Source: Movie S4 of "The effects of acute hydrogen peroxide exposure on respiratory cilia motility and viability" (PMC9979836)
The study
The author incubates freshly isolated pieces of C57/BL6 mouse trachea for 10 min in culture medium with different concentrations of hydrogen peroxide (H2O2), washes them, and examines ciliary motility, the fluid flow cilia generate and cell survival at set times from 0 to 120 min afterwards.

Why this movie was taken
It gives representative examples of the ciliated epithelium directly after treatment (0 min). Four panels show different treatments: A, 0.1% H2O2; B, 0.2%; C, 0.5%; D, 1%. There is no untreated panel. Imaging is label-free DIC (63x oil objective, 37 °C), so there are no fluorescent markers. In this study 0.50 µm microspheres were added to the bathing medium so that flow could be tracked. The "0 mins" label is the time after treatment, not a running clock. The study recorded 1 s clips at about 300 fps and 20 s clips at 30 fps; which was used here, and the playback speed, are not stated. Scale bars 10 µm.

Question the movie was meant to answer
What are the cilia and the particles in the medium doing immediately after exposure, and does this differ between H2O2 concentrations?

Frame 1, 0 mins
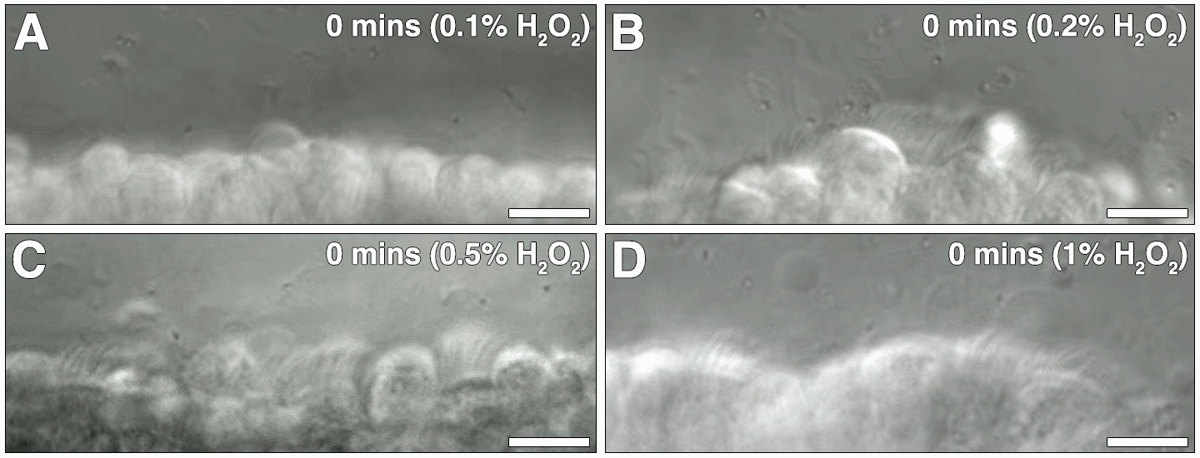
The mouse tracheal epithelium is seen edge-on, with its multiciliated cells facing the medium. Each of these cells normally carries a couple of hundred motile cilia, in which ATP-driven dynein arms slide the microtubule doublets of a 9+2 axoneme to produce a fast power stroke and a slower recovery stroke. Coordinated beating across neighbouring cells pushes fluid and mucus along the airway; here the particles in the medium, including added microspheres, will report that flow.

The experiment asks whether this machinery survives 10 min in H2O2, from roughly 30 mM (0.1%) to 300 mM (1%). H2O2 crosses membranes readily and can oxidise protein thiols and impair ATP production, so beating could fail through axonemal damage, energy loss or cell death.

At 0 min the epithelium is still in place at every dose, and cilia remain attached: fine, curved shafts stand out at 0.2%, 0.5% and 1%, so treatment has not stripped them away. At 0.1% the surface carries only a hazy fringe, which could mean fast beating, but also poor focus or sparse cilia. Cell tops bulge in several places, possibly from oxidative swelling, though dissection can also cause this and there is no untreated panel. One frame cannot show whether the cilia are beating.

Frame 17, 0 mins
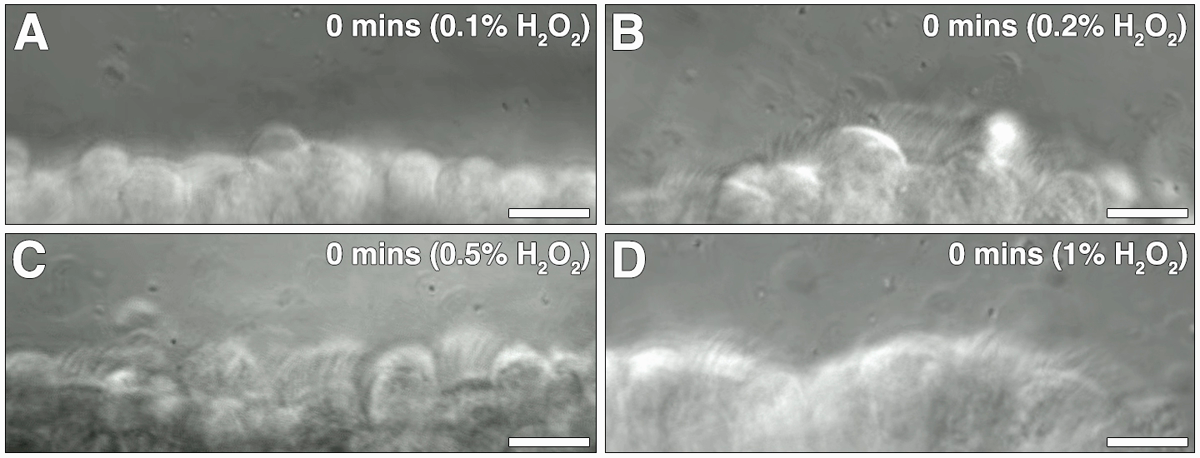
The cilia appear stalled at 0.2%, 0.5% and 1% H2O2: the curved shafts keep the same posture throughout, with no power or recovery stroke passing along them. At 0.1% the arrest is incomplete. Single cilia are not resolved, but a pale wedge of surface beside the domed cell brightens and fades about three times, and the dome rocks sideways by roughly 0.3 µm while neighbouring bulges stay put. So local a rhythm probably means that unresolved cilia there still beat and push the cell.

Particles in all four baths shift and drift in and out of focus without streaming along the epithelium, as in Brownian motion. If they are the 0.5 µm microspheres in water-like medium, their spread implies roughly 1/40–1/30 s per frame, so this interval lasts about half a second. Mouse tracheal cilia at 37 °C can beat at 22–27 Hz (PMC11955192), time enough for about ten strokes that the higher doses do not show.

Because the shafts remain attached, motor failure is more likely than cilia loss. Oxidised axonemal proteins or low ATP could each cause it, and the movie cannot separate them. Nor does stillness prove death: the bulging cell tops have not ruptured.

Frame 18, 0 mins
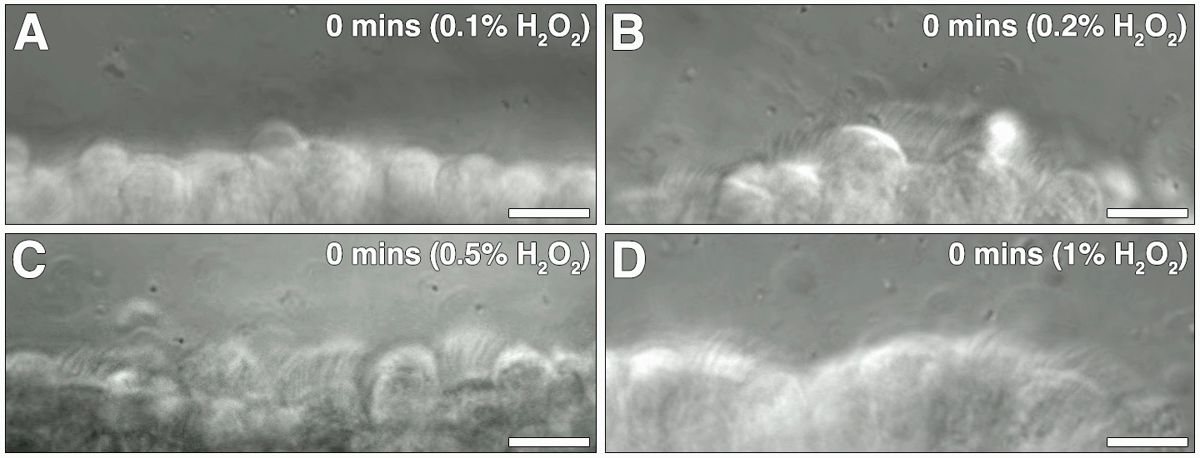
The system did not visibly change: the cilia remain stalled at 0.2%, 0.5% and 1% H2O2, with each tuft holding the same curvature as before. Repeated sampling of the same beat phase could mimic this, but it is unlikely to do so in separate tufts across three tissues. At 0.1% the wedge beside the domed cell stays dim; this step is too short to show another stroke.

The suspended particles agree, shifting only slightly and drifting in and out of focus instead of being carried along the epithelium, so cilia-driven flow is absent or too weak to see.

The lowest dose therefore differs in keeping some local movement, though that movement drives no visible current; with one field per dose and no untreated panel this remains tentative. Within a tuft at the higher doses, neighbouring shafts stay roughly parallel, so they have probably stopped in similar postures rather than collapsed. The bulging cell tops keep their outlines, with no new swelling or rupture; whether these cells can restart their cilia is not answered here.

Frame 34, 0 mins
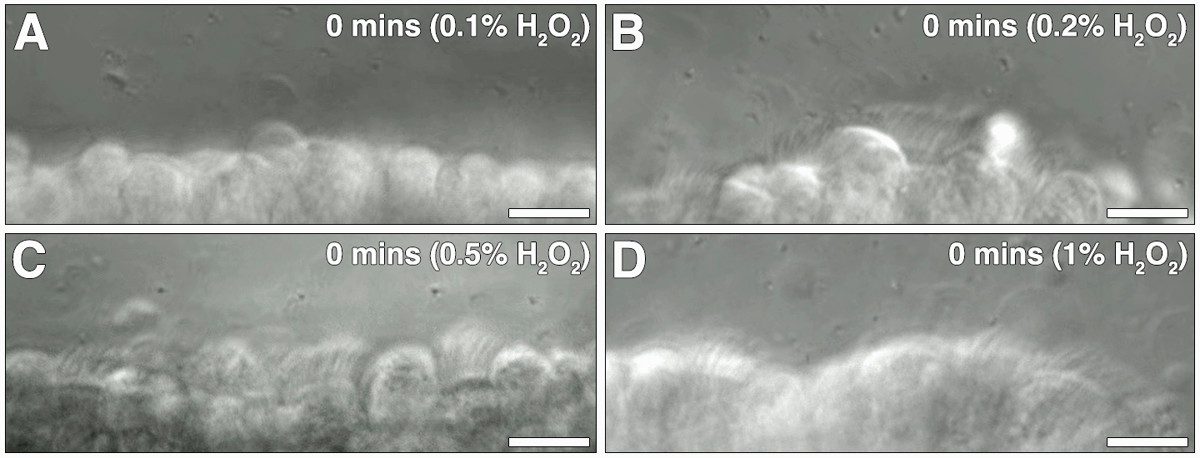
The cilia remain stalled at 0.2%, 0.5% and 1% H2O2, with no visible recovery: the tufts keep their curvature. At 0.1% the wedge beside the domed cell brightens and fades two or three more times and the dome sways with it, so local beating probably persists there.

The particles support missing propulsion at every dose. One just above the epithelium at 1% wanders only about a micron and stays near its starting place, while others in the baths shift or drop out of focus without a shared direction. If it is a 0.5 µm microsphere, diffusion would take roughly a few tenths of a second to carry it that far, enough for several beats of a healthy cilium. This is a rough guess, but it means the still shafts had time to beat and did not.

Thermal motion therefore seems to dominate beside the epithelium; in a working airway, ciliary flow would carry particles away. The bulging cell tops stay intact, so the stall is not accompanied by visible cell rupture here.

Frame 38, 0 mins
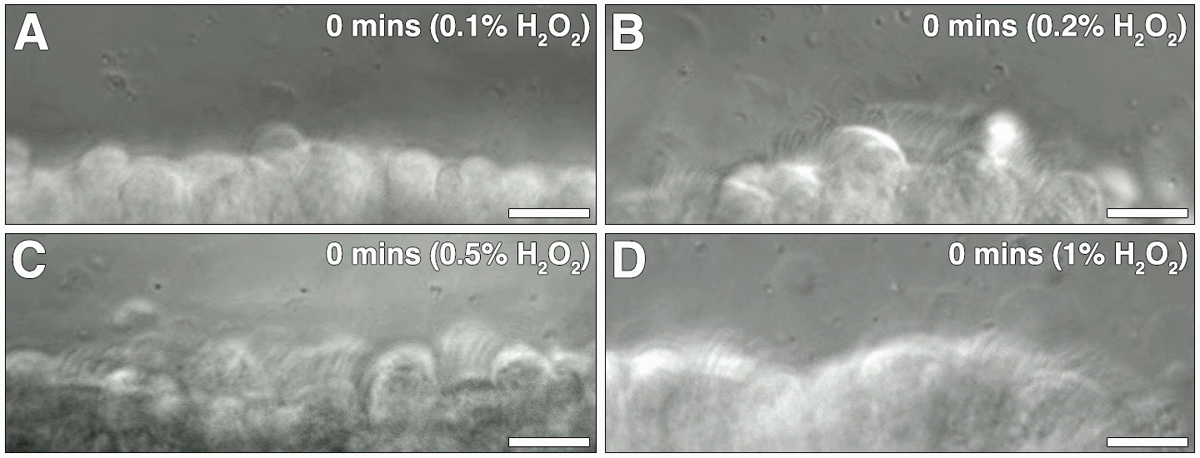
The system did not visibly change at the higher doses: cilia remain stalled at 0.2%, 0.5% and 1% H2O2. At 0.1% the wedge beside the domed cell brightens once and fades, continuing the local rhythm.

The most useful evidence is now at 0.5%, where a few particles hang only several microns above the tips of a tuft, where ciliary propulsion should be felt most strongly. They keep nearly the same positions relative to one another while the shafts below hold their curve, and one blurs as it probably diffuses out of focus. At this scale viscosity overwhelms inertia, so fluid coasts to rest almost as soon as its driving force stops. The absence of streaming therefore fits these cilia doing little or no propulsive work, although a very slow flow could be hidden by Brownian motion.

The bulging cell tops keep their outlines at every dose, so there is still no visible rupture. The doses differ only in the small movement left at 0.1%.

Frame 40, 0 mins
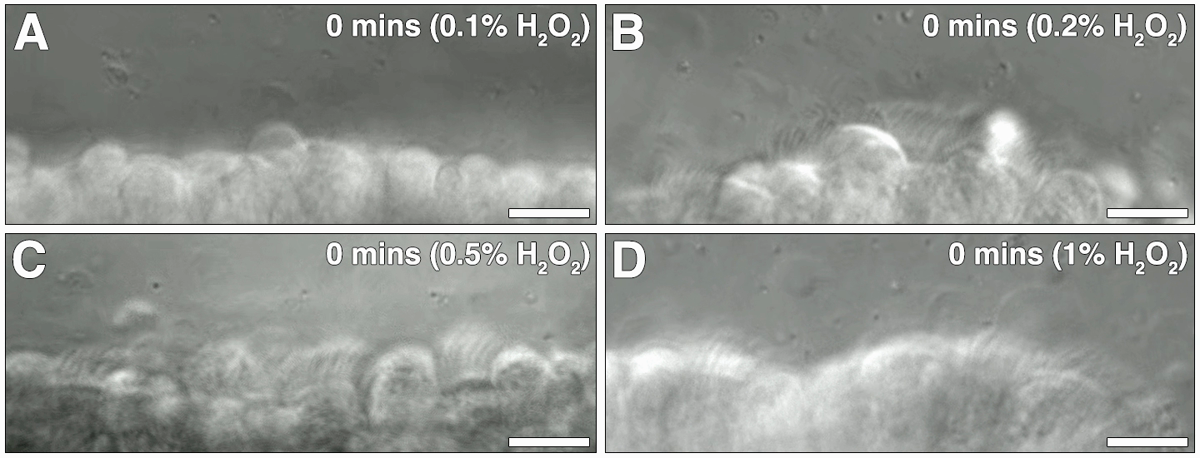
The cilia remain stalled at 0.2%, 0.5% and 1% H2O2. At 0.1% the wedge stays dim, as between earlier brightenings, while the domed cell shifts sideways by about a quarter of a micron, so local beating there may be continuing; the step is too short to show a full cycle.

The new detail is at 0.5%, where an irregular particle, perhaps two or more microspheres stuck together, changes its apparent orientation while staying a few microns above the same tuft. It probably tumbles by rotational Brownian motion, although separate particles shifting in depth could look similar. Shear from beating cilia can also rotate a particle, but it would normally carry the particle along as well. Here its neighbour fades in place, probably by leaving focus, and another beside the adjacent bulging cell wanders by less than about a micron. The medium is therefore still fluid enough for particles to move, which makes trapping in stiff mucus a less likely reason for the missing flow at this spot and points back to the idle cilia.

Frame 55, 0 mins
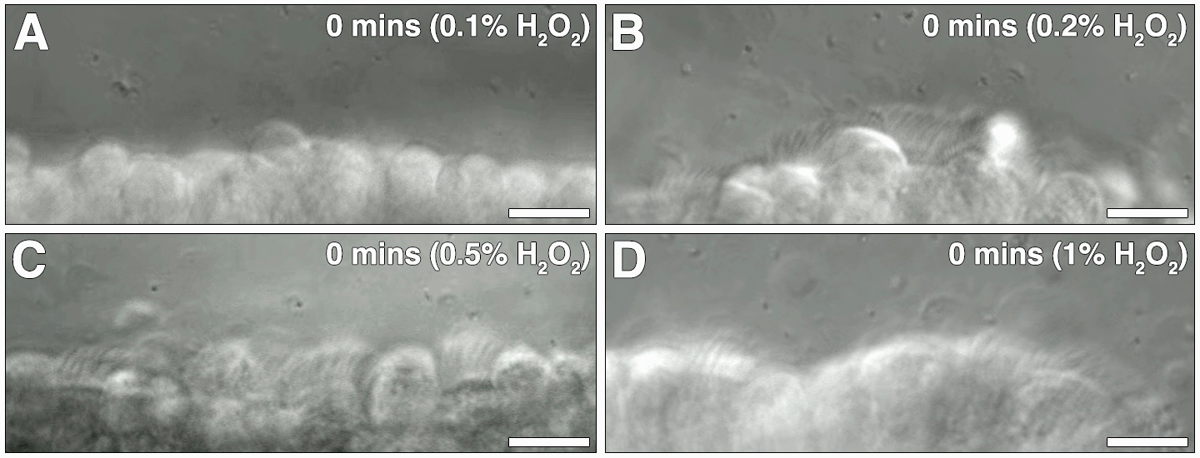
The cilia remain stalled at 0.2%, 0.5% and 1% H2O2, with tufts keeping their curvature. At 0.1% the wedge beside the domed cell brightens three times at nearly even spacing while the dome rocks by about 0.3 µm, as expected if a few unresolved cilia still beat against it.

The irregular particle above the 0.5% tuft supports the tumbling I suggested: its long axis shortens to a compact spot, as if seen end-on, then reappears tilted the other way, while its centre moves only about a micron. Particles shifting separately in depth are still possible. If it is a doublet of 0.5 µm spheres, thermal motion would reorient it substantially within a few tenths of a second, long enough for several healthy beats; a larger clump would take longer. The cilia below hold their posture throughout.

At 0.1%, a ragged clump in the bath also changes its outline but is not swept along, so the remaining beating drives little flow that far from the surface. The domed cell neither swells nor ruptures as it rocks.

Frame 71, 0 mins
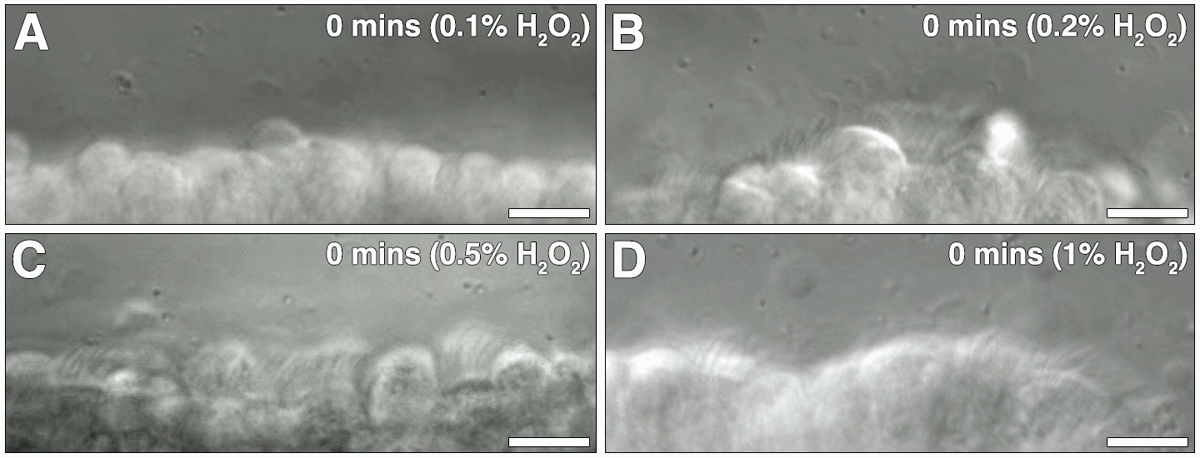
The cilia remain stalled at 0.2%, 0.5% and 1% H2O2, their tufts holding the same curvature. At 0.1% the wedge beside the domed cell again flashes three times, spreading from a narrow streak at the dome's edge along the neighbouring surface and then fading, while the dome sways; this looks like repeated ciliary strokes seen through haze.

The new evidence from the medium is at 0.5%. A spot several microns above the cilia first looks compact, then elongated, then resolves into two spots about 2 µm apart, one of which fades, probably by leaving focus. That spacing is too wide for two touching 0.5 µm microspheres, so they are more likely separate particles that overlapped in projection and diffused apart, although a loose clump coming undone is possible. This weakens my earlier reading of an irregular particle here as a tumbling doublet, since separate particles can look the same.

The case for missing propulsion does not depend on it: a ciliary current would tend to carry such close neighbours together along the epithelium, yet these part while staying near their starting place. The bulging cell tops remain intact.

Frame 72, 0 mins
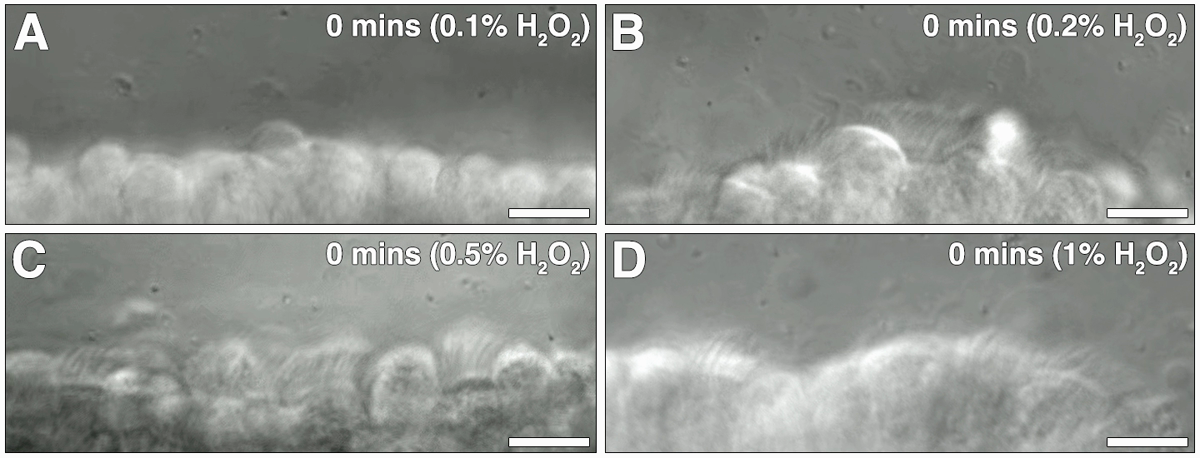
The system did not visibly change: cilia remain stalled at 0.2%, 0.5% and 1% H2O2 and the tufts keep their curvature. The wedge beside the domed cell at 0.1% is dim, and this step is too short to show a stroke.

At 0.5%, several particles spread over more than 10 µm of medium above the cilia each shift by about half a micron or less, without a shared direction. One comes into sharper focus while the close group beside it fades, as expected if each diffuses independently in depth. A ciliary current would add a common drift along the epithelium, and none is visible.

The particle beside the bulging cell again hardly leaves its place. It may be slowed by the nearby surface or loosely held by mucus or cilia, so it is weaker evidence for free, still fluid than I implied earlier; the particles higher in the bath carry that argument. Cell tops remain intact at every dose.

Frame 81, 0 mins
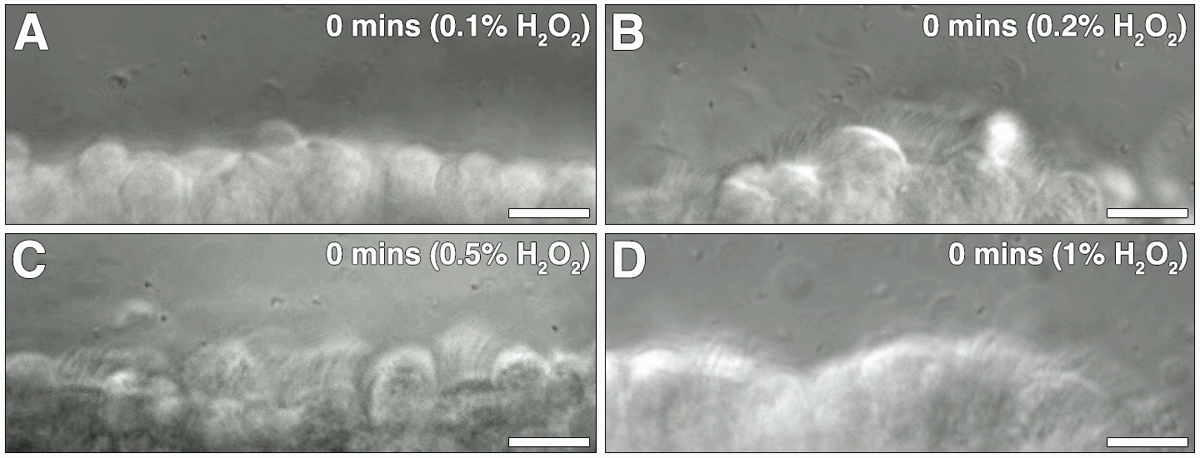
The cilia remain stalled at 0.2%, 0.5% and 1% H2O2, with tufts holding their curvature. At 0.1% the pale wedge beside the domed cell brightens, fades and starts to brighten again while the dome rocks. A focus shift would affect the whole field together, but other bulges nearby do not follow this rhythm, so unresolved beating cilia are the better explanation.

At 0.5%, two particles above the cilia separate from about 3.5 to 5 µm. One moves roughly a micron while the other stays nearly in place and becomes sharper, probably by diffusing into the focal plane. Flow along the epithelium would tend to move both the same way, although shear could also part particles lying at different heights or depths. Because these two lie at a similar height and share no sustained drift, independent Brownian motion fits better.

The ragged clump at 0.1% likewise shifts only about a micron, so the beating patch does not carry it away. No bulging cell top ruptures.

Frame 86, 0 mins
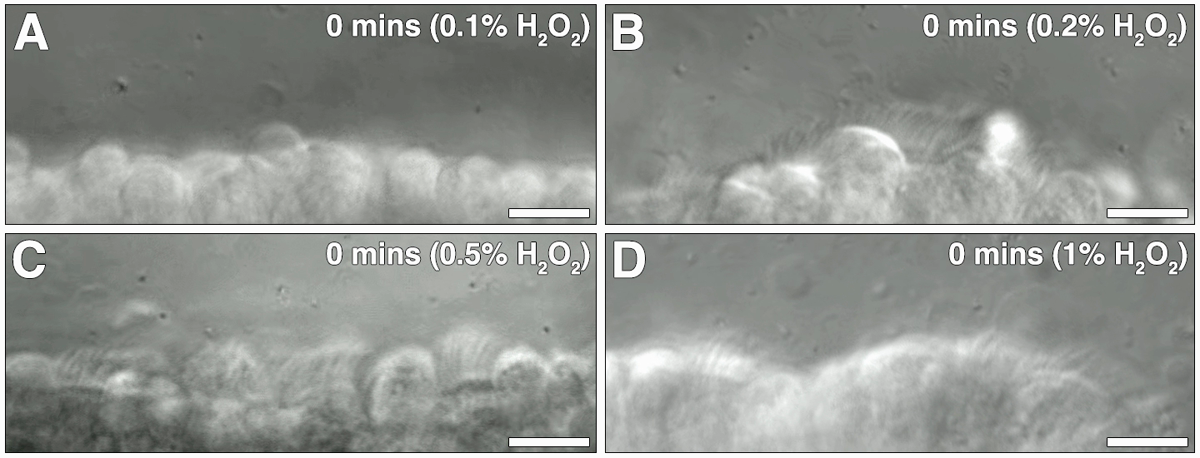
The cilia remain stalled at 0.2%, 0.5% and 1% H2O2, with tufts holding their curvature. At 0.1% the wedge beside the domed cell brightens and then fades within a few frames, one more cycle of its rhythm, and the dome moves with it.

At 0.5%, the two particles that had parted now come closer again, from about 5 to 4 µm. Steady shear would tend to keep separating them, so the reversal favours independent Brownian motion. One changes from a compact spot to an irregular shape about 2 µm long, which could be a loose clump tumbling or another particle drifting into projection beside it. The particle near the bulging cells shifts about a micron along the epithelium, further than its earlier wandering, so it is freer than I suggested. Others do not share its direction, so it does not indicate a ciliary current.

At 0.1%, the clump in the bath becomes more compact but is not carried away. Cell tops stay intact at every dose.

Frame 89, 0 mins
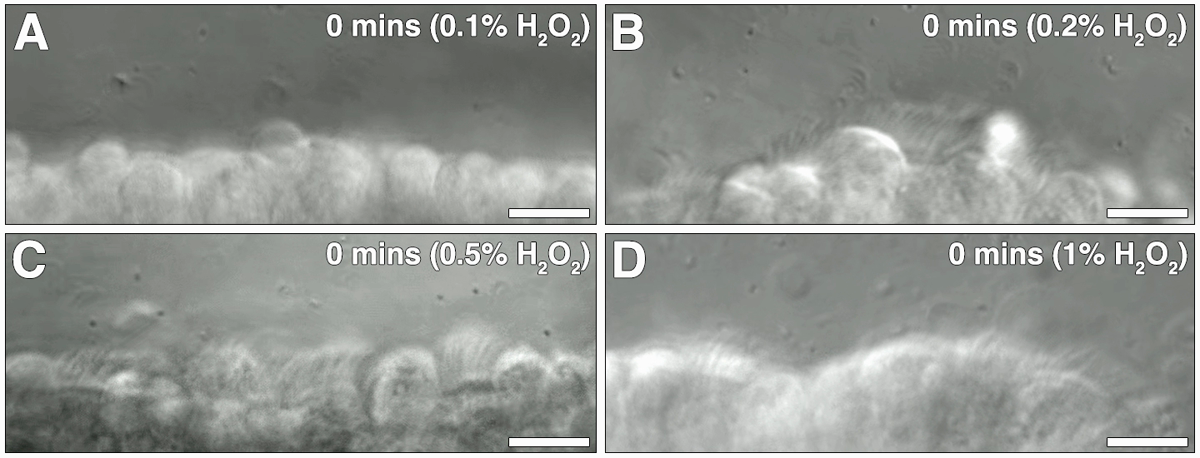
The cilia remain stalled at 0.2%, 0.5% and 1% H2O2: tufts hold their curvature, and the fan of shafts between two bulging cells at 0.5% keeps its spread throughout. At 0.1% the wedge beside the domed cell brightens only faintly before fading, while the dome still sways by about a quarter of a micron; the pattern fits continued local beating, but these few frames alone would not prove it.

Above the 0.5% fan, two particles close from about 5 to 4 µm apart, mostly because one shifts about a micron toward the other while sharpening as it probably diffuses into focus. An irregular particle farther along the bath barely moves, so a shared current is not carrying them. This again fits Brownian motion and little or no work from the cilia below.

At 0.2%, thin curved forms in the medium above the epithelium look clearer. They could be shed cilia, mucus strands or defocused particles; if shed cilia, a few have detached although the tufts remain. Cell tops remain intact.

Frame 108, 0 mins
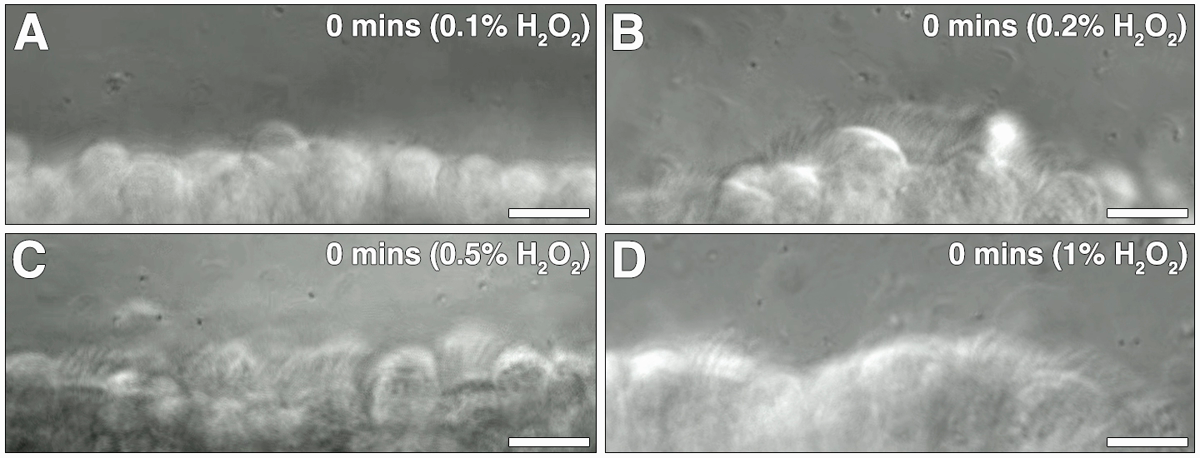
The cilia remain stalled at 0.2%, 0.5% and 1% H2O2, the shafts keeping their curvature. At 0.1% the wedge beside the domed cell brightens about three times, at intervals of five or six frames, and is brightening again at the end, with the dome rocking by about 0.3 µm. This regularity supports cilia that still cycle there; they probably have working motors and some ATP.

At 0.5%, the lower of the two particles above the fan of cilia moves roughly 1.5 µm toward the tips and then returns to nearly its starting height, while its partner moves differently. Back-and-forth flow could return a particle like this, but it should move its partner too, so Brownian motion remains the better explanation. A third particle beside the bulging cells stays within about a micron, again probably slowed by the nearby surface or loosely held.

The 0.1% clump stays in place, so no current from the beating patch reaches it, and cell tops remain intact at every dose.

